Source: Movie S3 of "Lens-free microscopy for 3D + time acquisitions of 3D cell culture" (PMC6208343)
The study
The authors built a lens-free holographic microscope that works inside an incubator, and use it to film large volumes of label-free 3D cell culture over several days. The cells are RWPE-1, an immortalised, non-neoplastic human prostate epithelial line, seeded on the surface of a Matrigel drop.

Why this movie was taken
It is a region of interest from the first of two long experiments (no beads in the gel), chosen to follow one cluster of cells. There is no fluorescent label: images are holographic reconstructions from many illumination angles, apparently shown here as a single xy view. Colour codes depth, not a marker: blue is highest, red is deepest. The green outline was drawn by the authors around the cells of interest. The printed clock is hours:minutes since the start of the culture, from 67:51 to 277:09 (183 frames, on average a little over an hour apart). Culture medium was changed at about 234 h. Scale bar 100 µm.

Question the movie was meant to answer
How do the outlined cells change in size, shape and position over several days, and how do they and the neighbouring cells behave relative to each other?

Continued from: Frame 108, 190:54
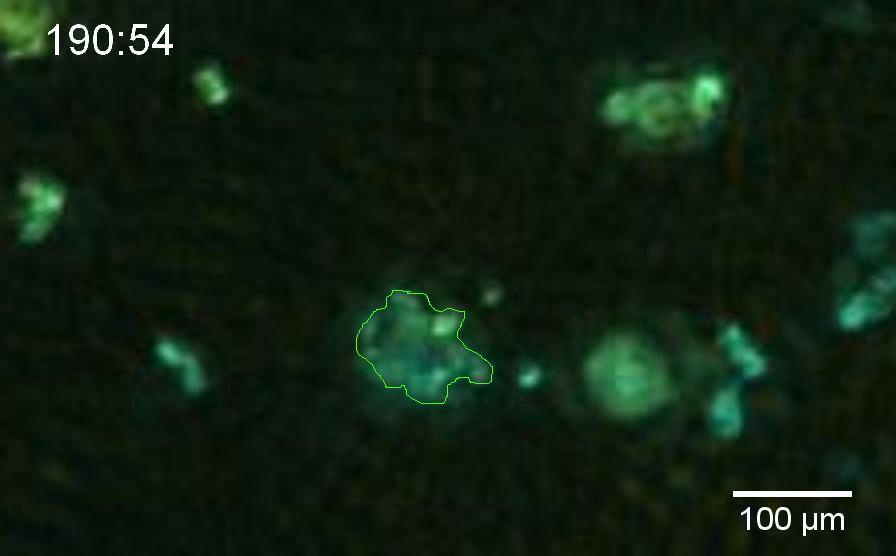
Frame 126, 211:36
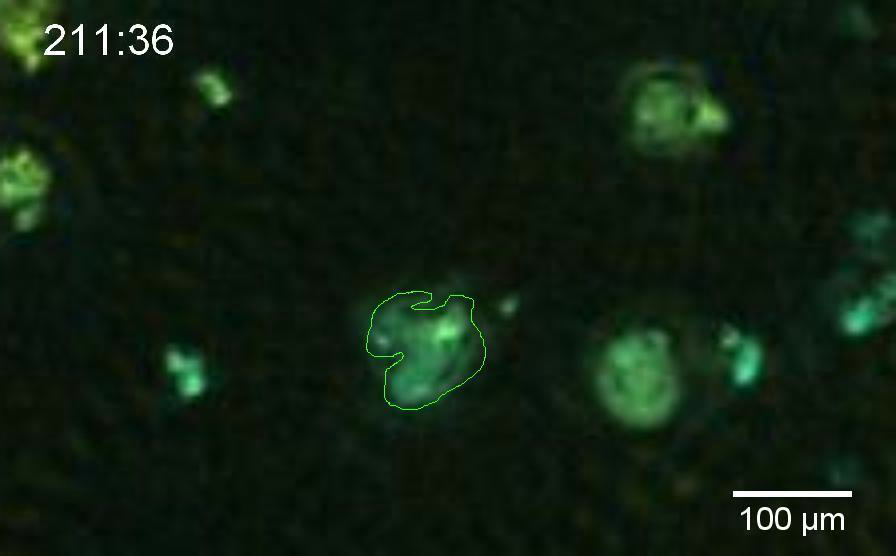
The outlined cells resume recruitment, and capture alternates with contraction. The single cell beyond the lower-right tip, uncaptured for days, shifts roughly 10 µm toward the group by 197:48 while the tip itself rounds off. At 200:06 the group puts out a lobe about 45 µm long on the opposite side, lost an hour later, so reaching is not aimed only at neighbours. By 201:15 an arm has reached the single cell, and by 204:42 both are drawn in, probably by actomyosin tension through a new junction. Losing this tip weakens my idea that it was a lasting anchor. The small cell to the upper right seems to be contacted at 201:15 and 208:09 but stays put and is outside again each time, so that contact is not secure. The group lengthens to about 125 µm, then contracts to about 100 µm with two deep notches, so it is still not a smooth acinus.

The large aggregate, by contrast, draws its end knobs into a rounder core with one remaining side lobe, suggesting growing cohesion. The sphere, now about 70 by 80 µm, gains bright surface bumps, perhaps dividing or rearranging cells. The right-hand chain loses its lower clump, which separates by 192:03 and moves off at about 25 µm/h, a crawling speed.

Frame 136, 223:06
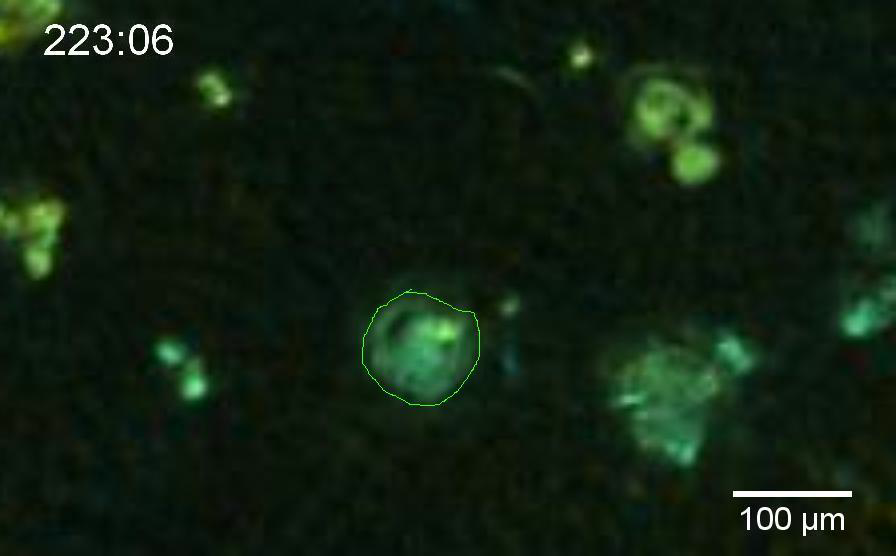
The outlined cells and the sphere swap behaviours: the loose group rounds up while the long-stable acinus breaks its smooth form. The outlined group closes its deep notches by 213:54, reopens a smaller one at 219:39, then becomes nearly circular by 223:06, about 95-100 µm across. With its span little changed, junctional tightening and cortical contraction probably outweigh outward traction. A dark internal space could be an early lumen, but diffraction or uneven packing would look similar. The small cell beside it remains uncaptured.

In the sphere, bright elongated cells appear along one flank at 213:54, protrude below by 215:03, and by 219:39 form a pointed tail. By 223:06 it is an angular mass of about 100 by 105 µm reaching the right-hand chain. Cells probably gained traction on the gel and spread; the depth coding suggests they also moved upward. Its stillness was therefore not a permanent acinar state.

The large aggregate's side lobe shifts around its edge and rounds into a bud, while its core opens into a ring.

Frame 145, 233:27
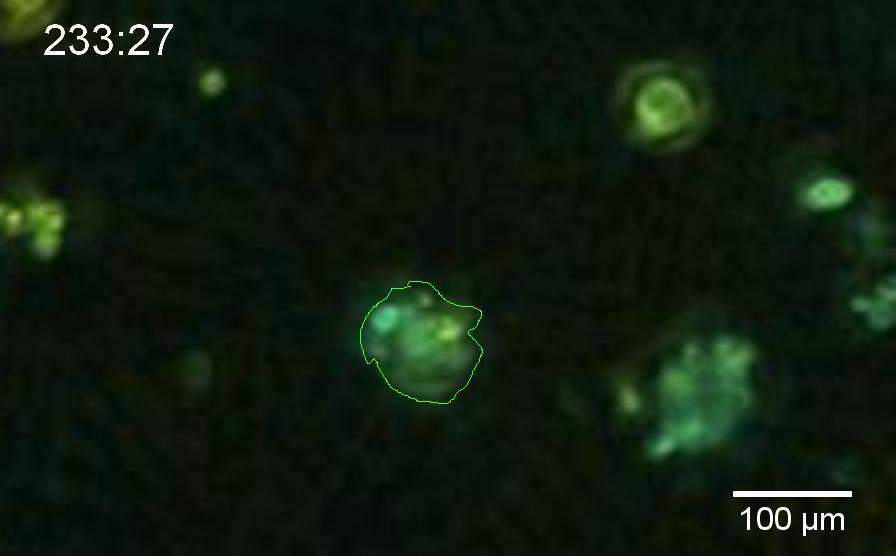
The outlined cells lose their nearly circular form by reaching out again, so that rounding was not settled acinar maturation. The small cell to their upper right is contacted at 224:15, outside at 226:33 and gone by 228:51, when a lobe marks that rim; it was probably captured at last. Meanwhile a cell-tipped arm about 45 µm long emerges below by 228:51, keeps nearly the same length through 232:18 and is gone by 233:27. Such a sudden loss could be retraction, but several distant cells also vanish or dim in that same hour, so disturbance around the medium change is at least as likely. Notches reopen and the dark space disappears, weakening the lumen idea.

The large aggregate sheds its bud, which pulls free by 226:33 with a trailing point, then travels about 110 µm toward the right-hand cells. At nearly 40 µm across it is probably multicellular, suggesting collective migration. The remaining core tightens to about 50 µm.

The former sphere, edged with radiating cells, absorbs its neighbour and shifts about 30 µm that way, consistent with traction.

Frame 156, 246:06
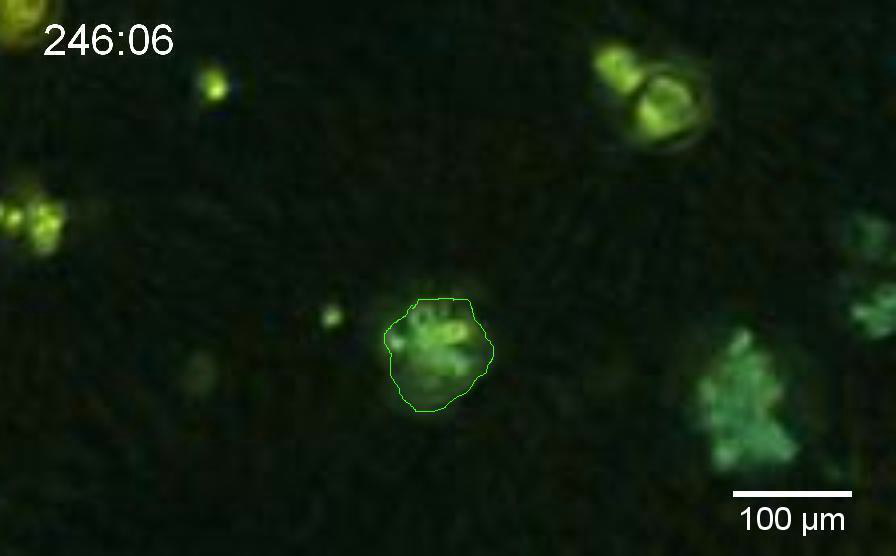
The shed bud reverses course and rejoins its parent, so its separation was not lasting. After 235:45 it rounds up and travels back at roughly 20-25 µm/h, touches the core by 243:48, then passes around to its far side by 246:06. Its depth coding meanwhile shifts to match the deeper core. Collective crawling fits this path, perhaps guided by traction or chemical cues, but the two have not fused: each keeps its own outline. A curved filament below the core at 240:21 lasts a single frame; similar filaments drift through elsewhere unattached to any cell, so it is more likely passing debris than a cell process. A small cell beneath the core at 243:48 is equally brief, a shed cell or a separate visitor.

The outlined cells close their notches after reopening them several times, ending near 90-95 µm across, which suggests cohesion and contraction gain slightly over spreading. A small cell appears beside them by 235:45, shed or from another depth, and stays uncaptured. The former sphere narrows into a wedge and shifts about 35 µm away from them, so neighbours do not always attract.

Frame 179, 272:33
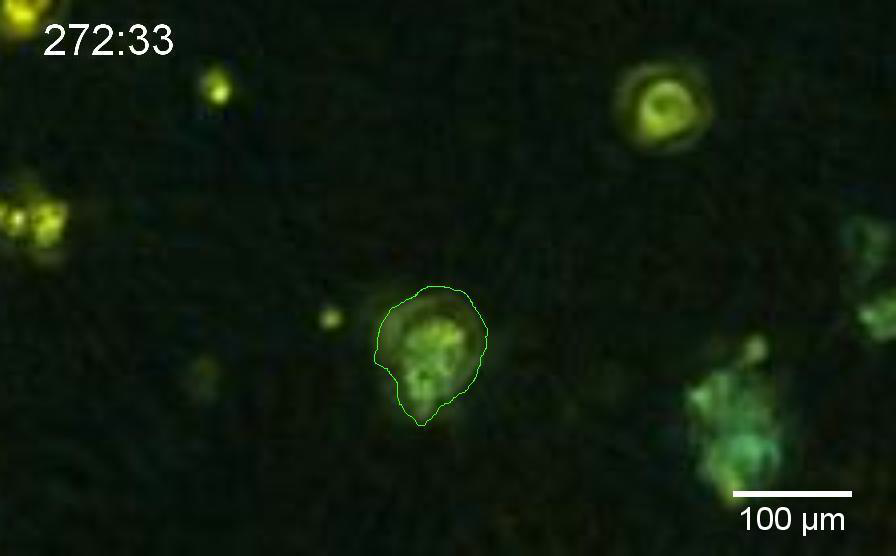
The outlined cells stay anchored as one cohesive group, without visible recruitment, but briefly reach far outward. A notch opens on their left flank by 255:18 and closes by 263:21. On the opposite side, a lobe bulges at 261:03 and by 262:12 is a pointed arm about 45 µm long, directed toward the former sphere; an hour later it is gone. A small, deeper body then lies about 100 µm beyond that rim with a faint thread behind it. It could be a cell that crawled out of the arm, but brief deep bodies pass here repeatedly, so retraction of the arm is as likely. By 272:33 the lower end tapers into a point, lengthening the group to about 115 µm while its width stays near 95 µm. Junctions probably hold the cells together while local matrix traction draws out such tips. The small cell beside them remains almost still, so proximity alone does not ensure capture.

The bud's reunion with its parent was only transient: by 250:42 it has elongated and travelled about 75 µm, then leaves the view. Its parent stays round near 50 µm, suggesting stronger internal cohesion than adhesion to the bud; its dark centre could be a lumen or diffraction.

The former sphere withdraws from its tip cell by 255:18, leaving it stationary. The mass shifts about 30 µm overall, and its edge nearly regains the cell by 272:33, as weak adhesion and collective crawling would allow.

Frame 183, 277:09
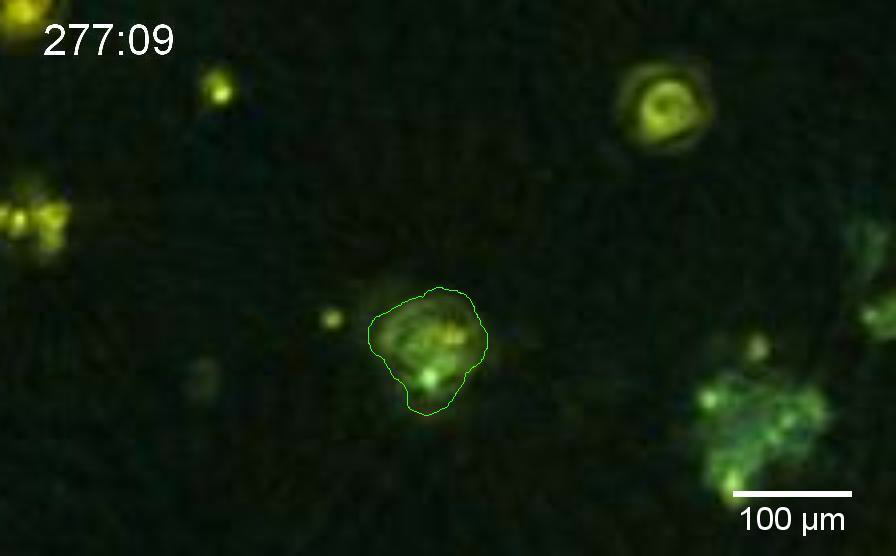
The outlined cells finish as a cohesive group that keeps remodelling its edge. The pointed lower end withdraws by 273:42, making the outline about 95-100 µm both ways, then pushes out again by 274:51 and ends as a blunt lobe. Cortical contraction and local matrix traction probably still alternate there, with junctions intact; the group has not settled into a smooth acinus. The small cell beside it remains still and uncaptured.

The former sphere spreads much more, from about 80 to 110 µm wide. Its left and lower corners hold almost still, as anchors would, while a cleft lobe emerges on its far side at 276:00 and the cleft largely fills by 277:09. An angular body and a lobed cluster appear beside its near side at 274:51; the cluster is gone at 276:00 and the last body by 277:09. Their deeper coding, brief stay and position opposite the new lobe fit passage beneath the mass better than capture, so the spread more likely comes from its own cells gaining traction. The bud's round parent stays unchanged, so growth, cohesion and motility remain unevenly balanced across neighbours.

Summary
RWPE-1 cells in this culture built multicellular groups mainly by crawling, catching neighbours and pulling them in, with cell-cell cohesion competing against grip on the matrix. From 67:51 to 80:30, contacts around the outlined cells formed and broke within hours. Recruitment then enlarged the group into a branched assembly, about 345 µm tip to tip at 96:36. Its arms shortened, and one broke by 104:39, but the stranded cells were probably recovered by 112:42.

After the capture at 124:12, the cells mostly consolidated. Their two domains merged around 159:51-172:30, with occasional recruitment resuming from 201:15. The group was nearly circular at 223:06, then reopened notches and kept extending and withdrawing lobes until 277:09, including a pointed arm at 262:12. Integrin-based traction, E-cadherin junctions and actomyosin contraction probably drove this cycle, but none was labelled. Meanwhile, one compact sphere grew quietly until about 211:36, then spread, while the large upper aggregate probably passed cells to a neighbour (181:42-184:00), shed a bud and became a round body.

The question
The movie answers this partly. Outlined shape is clear: separate cells (67:51), branched strand (90:51), lobed sheet (124:12), notched cluster (211:36), compact but irregular mass (277:09). Projected size peaked with recruitment, then settled near 95-120 µm; volume and cell number are not measurable here. The group moved up roughly 100 µm between 90:51 and 124:12, partly through gaining and losing cells, then about 65 µm toward the lower right by 211:36, and little afterward. Neighbours approached, joined, detached or stayed apart (82:48-83:57, 103:30-112:42, 117:18-124:12). Frames an hour apart and a single view leave some captures and all forces inferred.

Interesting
1. Cells and groups often extended toward each other before touching (82:48, 93:09, 121:54). This could be guidance by traction through the gel; I am moderately confident, since chemoattraction or chance remain possible. On Matrigel with added collagen, smooth-muscle cells migrate directionally during network assembly, and blocking actomyosin weakens this (PMC9424768); whether RWPE-1 cells do the same is untested here. Embedded beads would map gel displacement, while myosin inhibition and chemokine-receptor blockade would separate the causes.

2. The sphere held its place for about six days, then became an angular, spreading mass from 213:54. The change itself is clear and began before the medium change. Loss of basement membrane or polarity is only a guess; staining laminin, E-cadherin, cortical actin and apical markers before and after would test it.

3. Separate structures, including the outlined group and round aggregate, shift toward deeper coding between 124:12 and 277:09. In the wide view of the same culture (Movie S1), the whole sloping cell layer shifts by a similar apparent depth, roughly 140 µm, across the full field. I am therefore confident that this is not independent invasion; whether the gel settled or the sample or focus drifted remains open. Fixed beads on the dish and in the gel would distinguish these. The former sphere briefly shifts the opposite way as it spreads (213:54-223:06), which makes real upward movement there more believable.

